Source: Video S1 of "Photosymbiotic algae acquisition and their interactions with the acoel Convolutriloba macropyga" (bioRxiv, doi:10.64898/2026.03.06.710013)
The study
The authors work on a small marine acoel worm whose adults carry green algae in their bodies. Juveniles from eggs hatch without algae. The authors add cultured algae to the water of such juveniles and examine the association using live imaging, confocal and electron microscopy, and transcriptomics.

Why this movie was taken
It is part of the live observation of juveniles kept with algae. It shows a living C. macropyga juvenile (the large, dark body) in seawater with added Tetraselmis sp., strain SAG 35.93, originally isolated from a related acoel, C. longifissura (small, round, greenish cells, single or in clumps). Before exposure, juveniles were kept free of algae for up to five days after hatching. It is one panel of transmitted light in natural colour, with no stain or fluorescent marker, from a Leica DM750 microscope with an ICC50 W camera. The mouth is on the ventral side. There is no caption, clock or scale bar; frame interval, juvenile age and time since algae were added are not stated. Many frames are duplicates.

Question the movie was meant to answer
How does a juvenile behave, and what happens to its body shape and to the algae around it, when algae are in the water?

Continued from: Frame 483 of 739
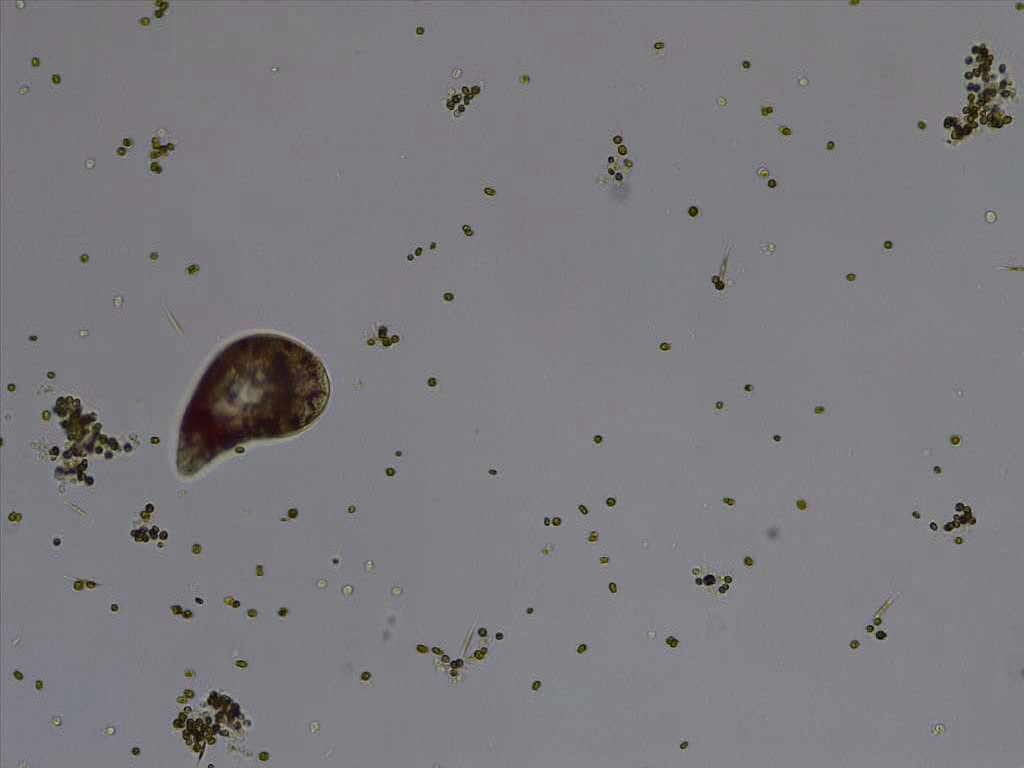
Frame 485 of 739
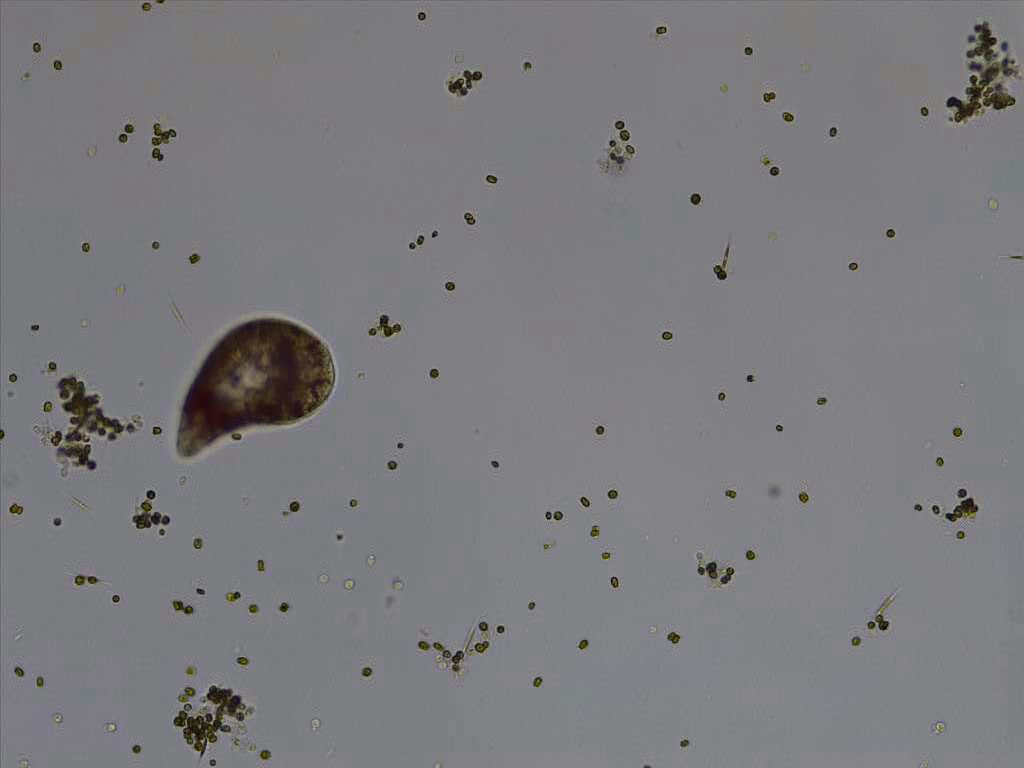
The juvenile still holds its bend toward open water, with the concave flank and overall length almost unchanged, so the longitudinal muscles on that side probably remain shortened. Moving and refocusing the field makes settled cells shift by different amounts across it, so small changes in the worm's outline cannot be read as contraction. The worm, the large clump and the small one behind the tail again shift together more than nearby settled algae, which agrees with these thicker bodies standing above the glass. The worm also gains slightly on both clumps in the direction its broad end points, so a very slow glide is not excluded.

The alga in the concavity now lies about half a cell's width nearer the tail tip, still at the body's outer edge. That weakly favours slow ciliary transport over firm attachment, although refocusing could account for part of it. The broad end's granules and the pale rings soften with focus. The alga lost beneath the body has not reappeared, and I see no swallowing.

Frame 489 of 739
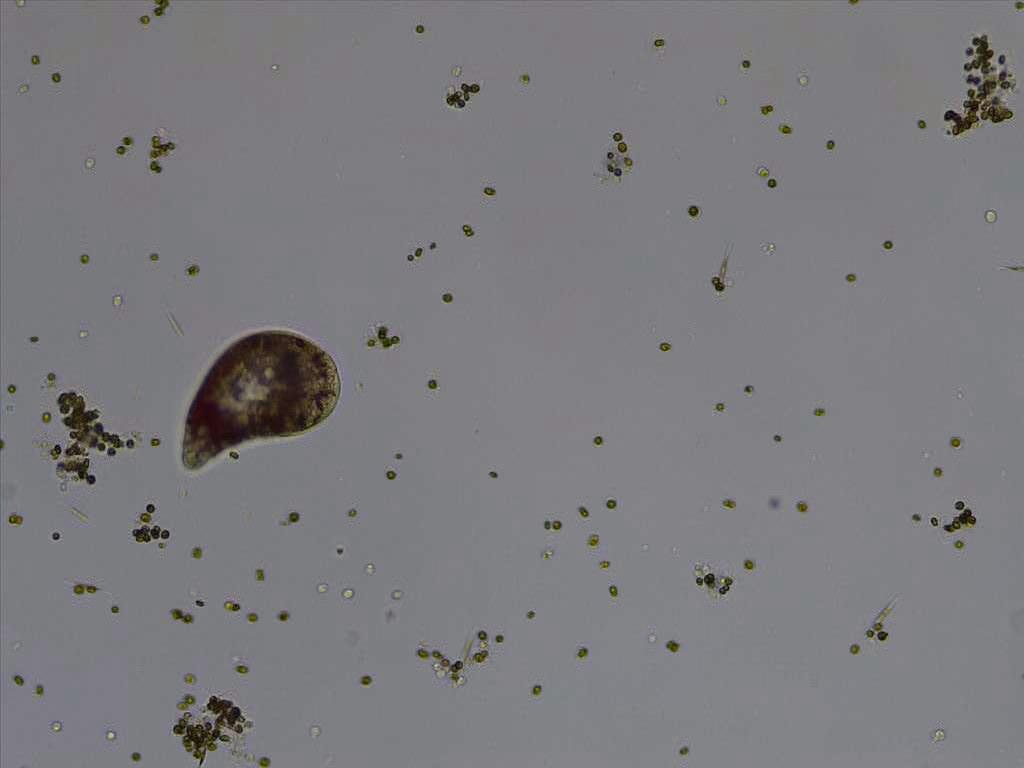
The juvenile keeps its bend toward open water without lengthening or tightening it, so the longitudinal muscles of the concave flank are probably still holding tension. Measured against the settled cells, tail and broad end both shift toward open water by less than a cell's width. The clumps barely share this sideways part, so height above the glass may not explain all of it; a very slight slip of the tail's hold is possible, but the field is still being moved and refocused.

The alga in the concavity first moves along with the body, then slips about one cell's width closer to the tail tip and slightly away from the flank, mostly in one late step. That strengthens the case for tailward ciliary transport and argues against firm attachment or capture. Round pale spots and granules sharpen inside the body with focus, so they are not evidence of newly swallowed algae. The alga lost beneath the worm has not reappeared.

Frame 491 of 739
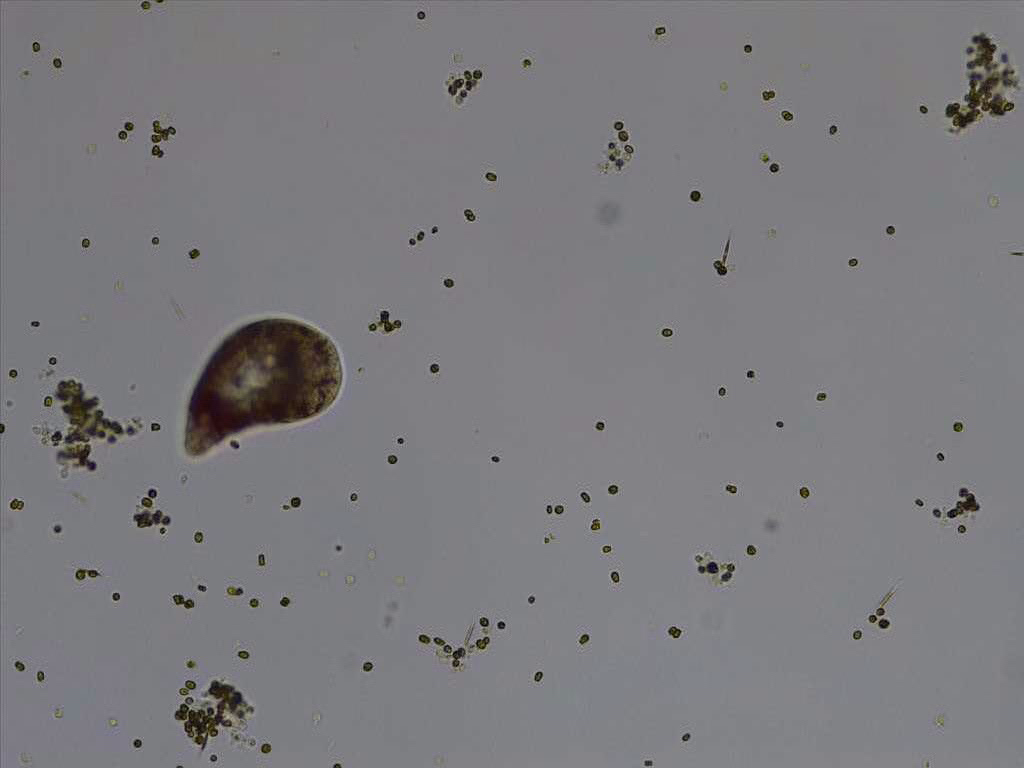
The juvenile keeps its bend toward open water, with the same concave flank and overall length, so the longitudinal muscles on that side are probably still holding tension. Once the field's movement is subtracted using the settled cells, the tail tip and large clump shift together by much less than a cell's width. The sideways shift seen last time shows no clear continuation, but so short a step cannot tell whether the tail has stopped slipping.

The focus now reaches the settled algae, which sharpen, while the large clump and much of the worm's outline soften. This agrees with both standing above the glass. The alga in the concavity stays slightly soft too, so it is probably suspended beside the body rather than settled. It moves only a fraction of a cell's width outward from the flank, too little alone to prove flow, but it remains outside. The alga lost beneath the worm has not reappeared, and I see no swallowing.

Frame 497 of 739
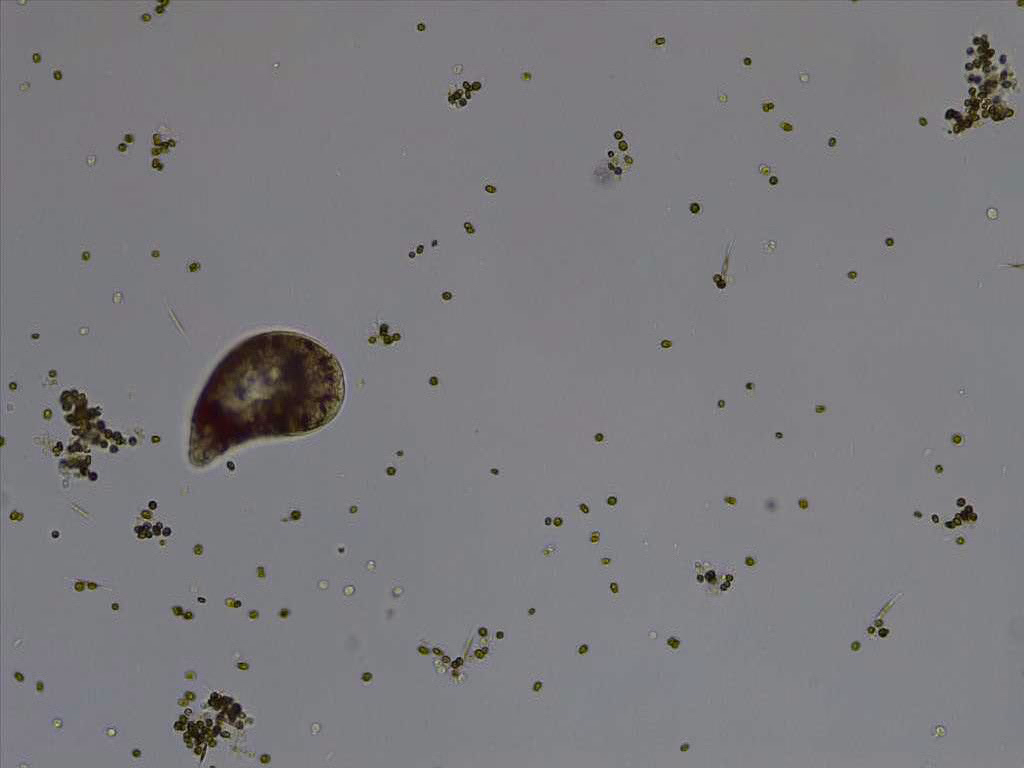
The juvenile keeps its bend toward open water but slides about half a cell's width in the direction its broad end points, probably driven by its cilia while the longitudinal muscles on the concave flank stay shortened. Tail tip and broad end shift together by similar amounts, so this is slippage of the whole body rather than lengthening. The large clump does not share the full shift. The advance is gradual, spread over the interval, and continues the small forward gains of the preceding frames, so a loose hold or drag on the glass fits better than firm anchorage.

Meanwhile the alga in the concavity moves about one cell's width tailward and outward, most of it late. The worm slipping forward as the alga goes backward is what tailward ciliary beating should produce. The alga is being released beside the tail tip, not captured. The one lost beneath the body has not reappeared, and I see no swallowing.

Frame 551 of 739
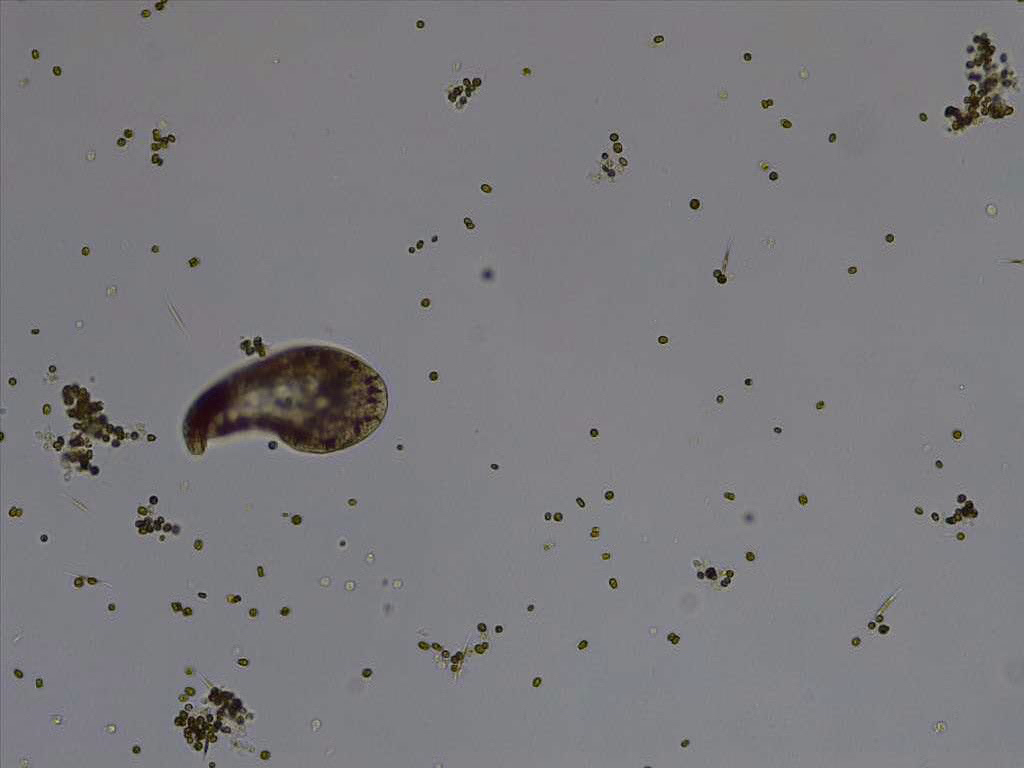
The juvenile relaxes, bends again and lengthens toward open water while its ciliary current strips a whole algal clump past its body. It straightens into a teardrop, then the same flank turns concave again, and finally the broad end reaches forward into the longest shape of this interval, leaving the tail hooked almost in place. Longitudinal muscles probably release, shorten again on that side, then yield to circular ones.

The small clump ahead stays put until the broad end nears it, then is swept about a dozen cell widths tailward along the convex flank within some ten frames, fastest beside the body. A single alga creeps toward the opposite flank and accelerates into the concavity. Farther off, a defocused, probably suspended cell drifts steadily toward the worm, so the inflow may reach beyond a body length, though swimming could contribute.

The alga released at the tail drifts outward, slows and ends overlapping the edge of the small clump behind it; whether it stays there is not yet clear. I see no swallowing.

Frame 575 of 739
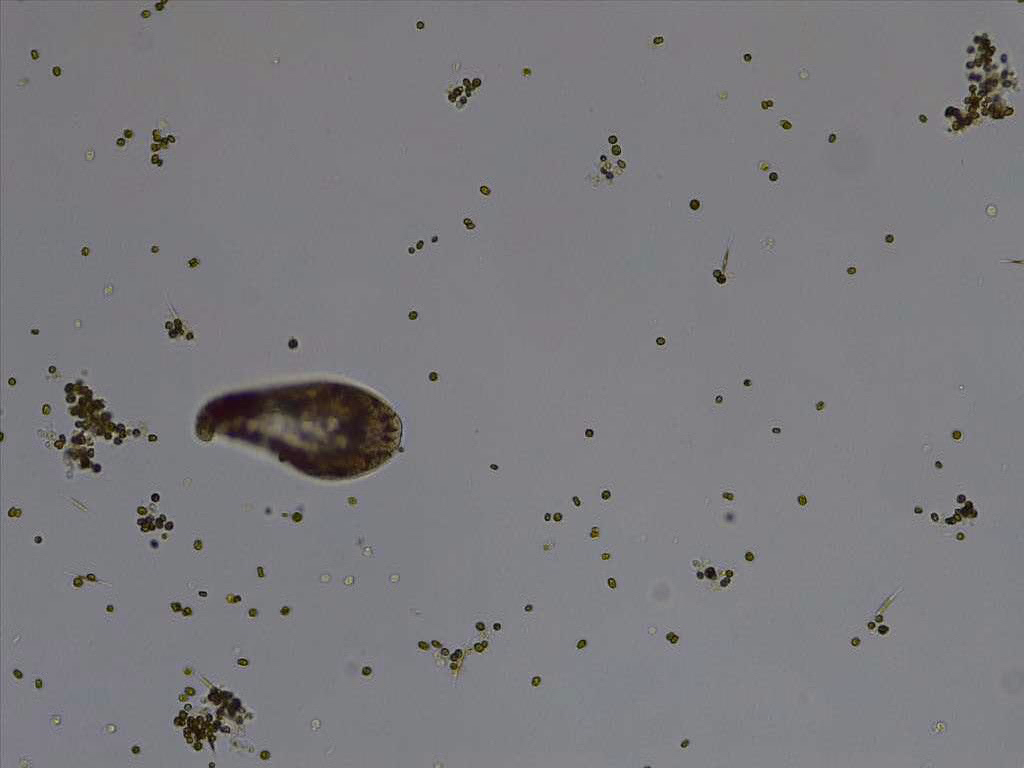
The juvenile eases out of its bend and pivots, its broad end swinging toward the concave side while the tail unhooks and slips a couple of cell widths the other way. Longitudinal muscles on that side probably relax. The body also edges forward by about a cell's width, so the tail's hold is loose at best.

Its ciliary current now shows on both sides. The suspended cell reaches the convex flank, accelerating as it nears and slowing after passing, while the displaced clump drifts outward ever more slowly. On the other side, a small cell approaches, then curves tailward before reaching the body.

The alga in the concavity behaves differently: it moves with the flank and ends overlapped by its edge, perhaps pushed or briefly held in mucus. The broad end also reaches a stationary alga. Neither is visibly swallowed. The released alga slides past the small clump behind the tail, so the outflow does not gather it there.

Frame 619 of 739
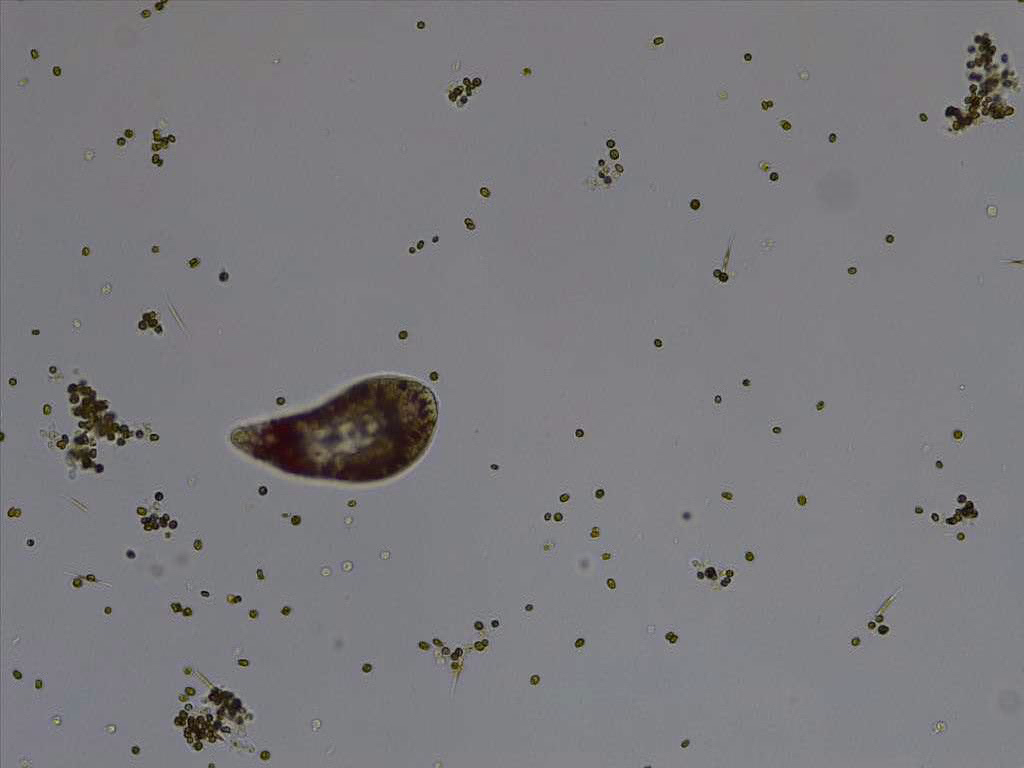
The juvenile reverses its bend while creeping forward, so it is exploring with only a loose tail hold. It first shortens a little as its broad end swings farther toward the concave side, then lengthens and swings the other way as the opposite flank turns concave; longitudinal contraction probably switches sides. Tail and broad end both end about three to four cell widths farther forward, the tail unhooked into a narrow cone, so this is net travel rather than just stretching.

The opposite flank now uncovers an alga within about a cell's width of where one was lost beneath the worm much earlier. It is almost certainly that cell, so it was simply covered, not swallowed. Another, probably the one overlapped by the flank earlier, emerges and slips tailward and outward, which argues against lasting capture. The one at the broad end's edge shows briefly through the rim, then vanishes as the body advances, with hiding or swallowing both possible; the worm then reaches another settled cell.

Ciliary inflow now looks long-range: a defocused cell over a body length ahead drifts toward the worm. Behind, the suspended cell that passed the body slows as it leaves. I see no swallowing.

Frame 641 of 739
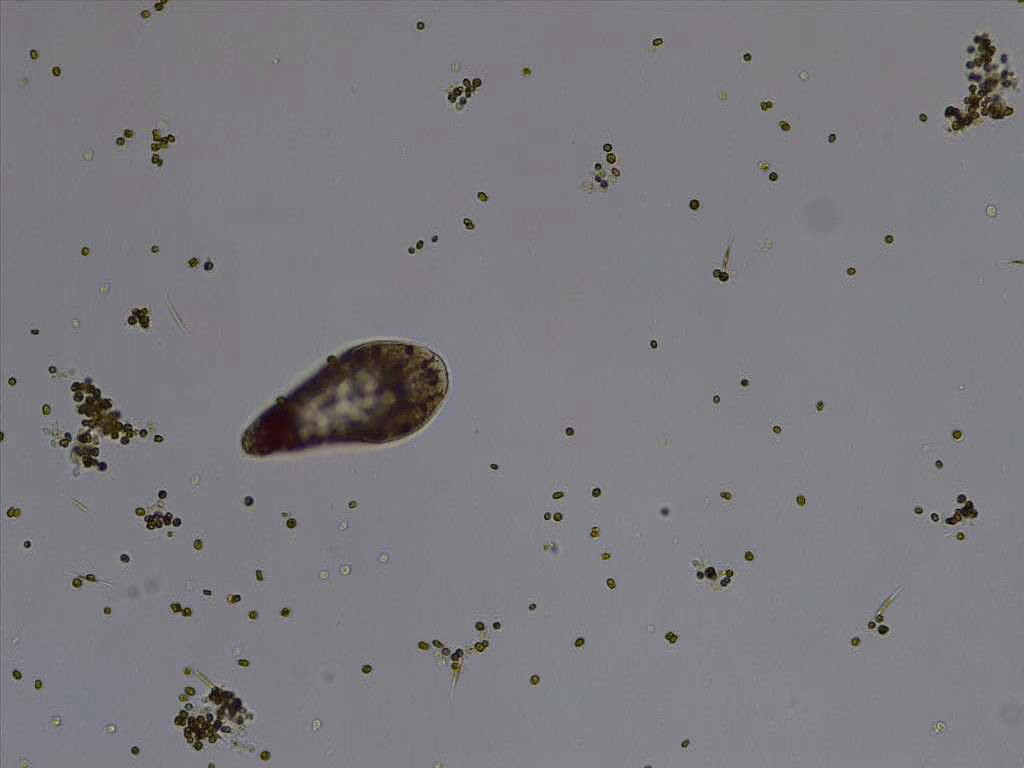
The juvenile stretches its broad end farther to the same side, holds the curve, then shortens and straightens while its cilia carry one alga along the bent flank. The broad end first extends two or three cell widths beyond its old limit; the tail then draws forward about one, and most of the bend is lost in a late, quick step that leaves a slightly shorter body. Circular muscles probably drive the reach, followed by general longitudinal shortening and release on the concave side.

The flanking alga creeps at first, speeds up tailward as it nears the surface, then slows at the body edge. Another cell near the tail stays put and is met by the straightening flank, so that contact is mechanical rather than ciliary. The alga last touched by the broad end keeps its place as the thin rim slides across it and shows through for a few frames, until I can no longer tell it from pigment spots.

Defocused cells ahead keep drifting in, while the displaced clump and single cells behind drift away, so ciliary pumping continues throughout. I see no swallowing.

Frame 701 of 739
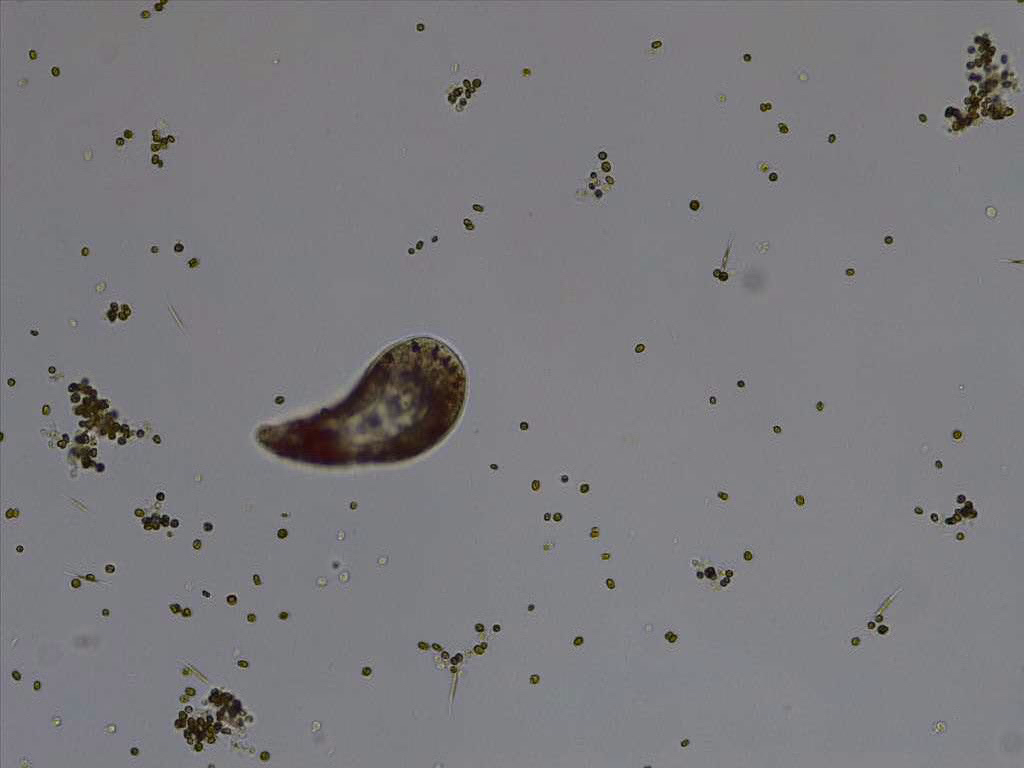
The juvenile straightens, bends to the same side again and creeps forward in two parts: the broad end reaches out about two cell widths, then the tail follows by a similar amount. Circular muscles probably drive the reach and longitudinal ones draw the tail up, before stronger shortening along the concave flank deepens the final bend. The tail's hold thus appears to be released and renewed.

Two algae show that being covered need not mean capture. The settled one near the tail is covered by the straightening flank and reappears in the same place. The one the broad end had covered comes back into view at the rim, lies briefly outside the body at its old position, and is covered again. The alga carried along the flank is lost at the edge; at the end a similar round cell shows there, several cell widths nearer the tail, and may be the same one.

Ciliary flow gives a complete trace: a defocused cell approaches the convex flank, speeds up near it, then curves tailward and outward while slowing. Another drifts in from farther ahead and sharpens, so it is changing height too. The pumping renews encounters, but I see no swallowing.

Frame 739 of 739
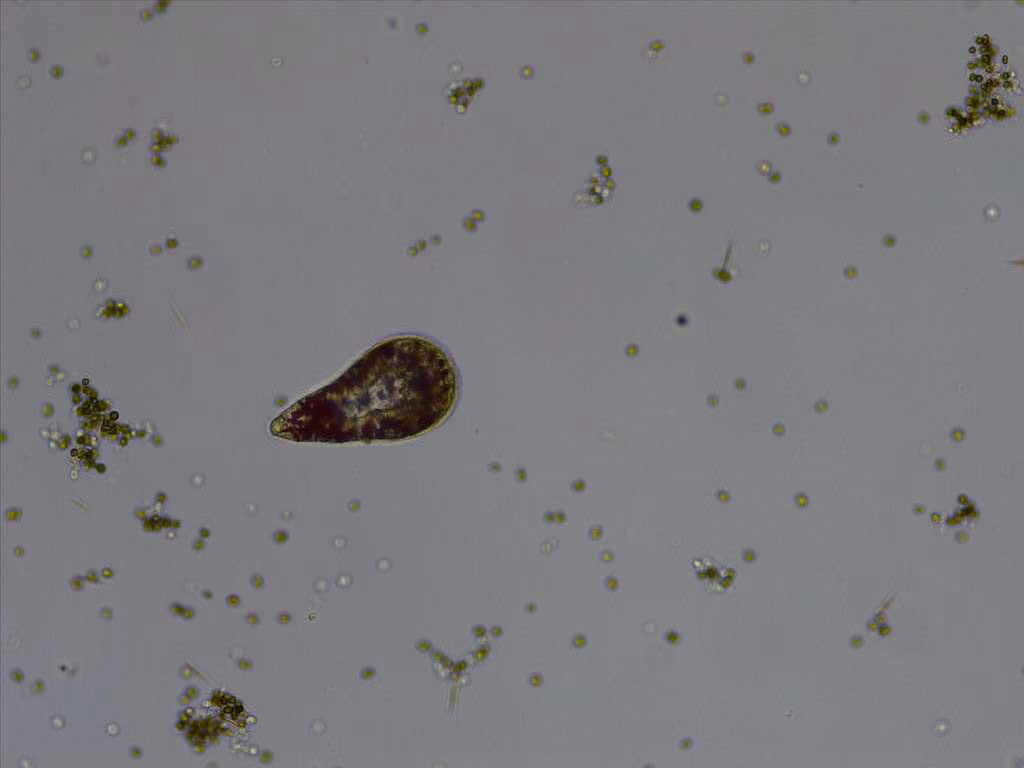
The juvenile ends the movie by shortening and unbending while its cilia deliver more algae to the flank. Its tail first draws forward, probably by longitudinal contraction, then the bend is lost in a quick step. The tail slips partly back, leaving a plump teardrop and reinforcing the evidence for a loose hold.

Two algae drift in from just ahead, one behind the other, speeding up as they near. Each meets the rim beside the broad end and is carried tailward along the formerly convex flank; the second ends overlapped by the rim, and I lose the first. Farther ahead a defocused cell drifts steadily inward, while a suspended cell behind drifts outward. The settled cell by the tail stays put. The place where the broad end covered a small alga well before is now exposed and empty, so that cell was moved, carried off or taken up.

Focus now favours the worm, so its sharper mottling is not evidence of new algae. Overall, the juvenile explores by repeated bending and stretching while ciliary flow renews encounters. Some covered algae reappear and a few are lost, but with the ventral mouth hidden, swallowing is neither shown nor excluded.

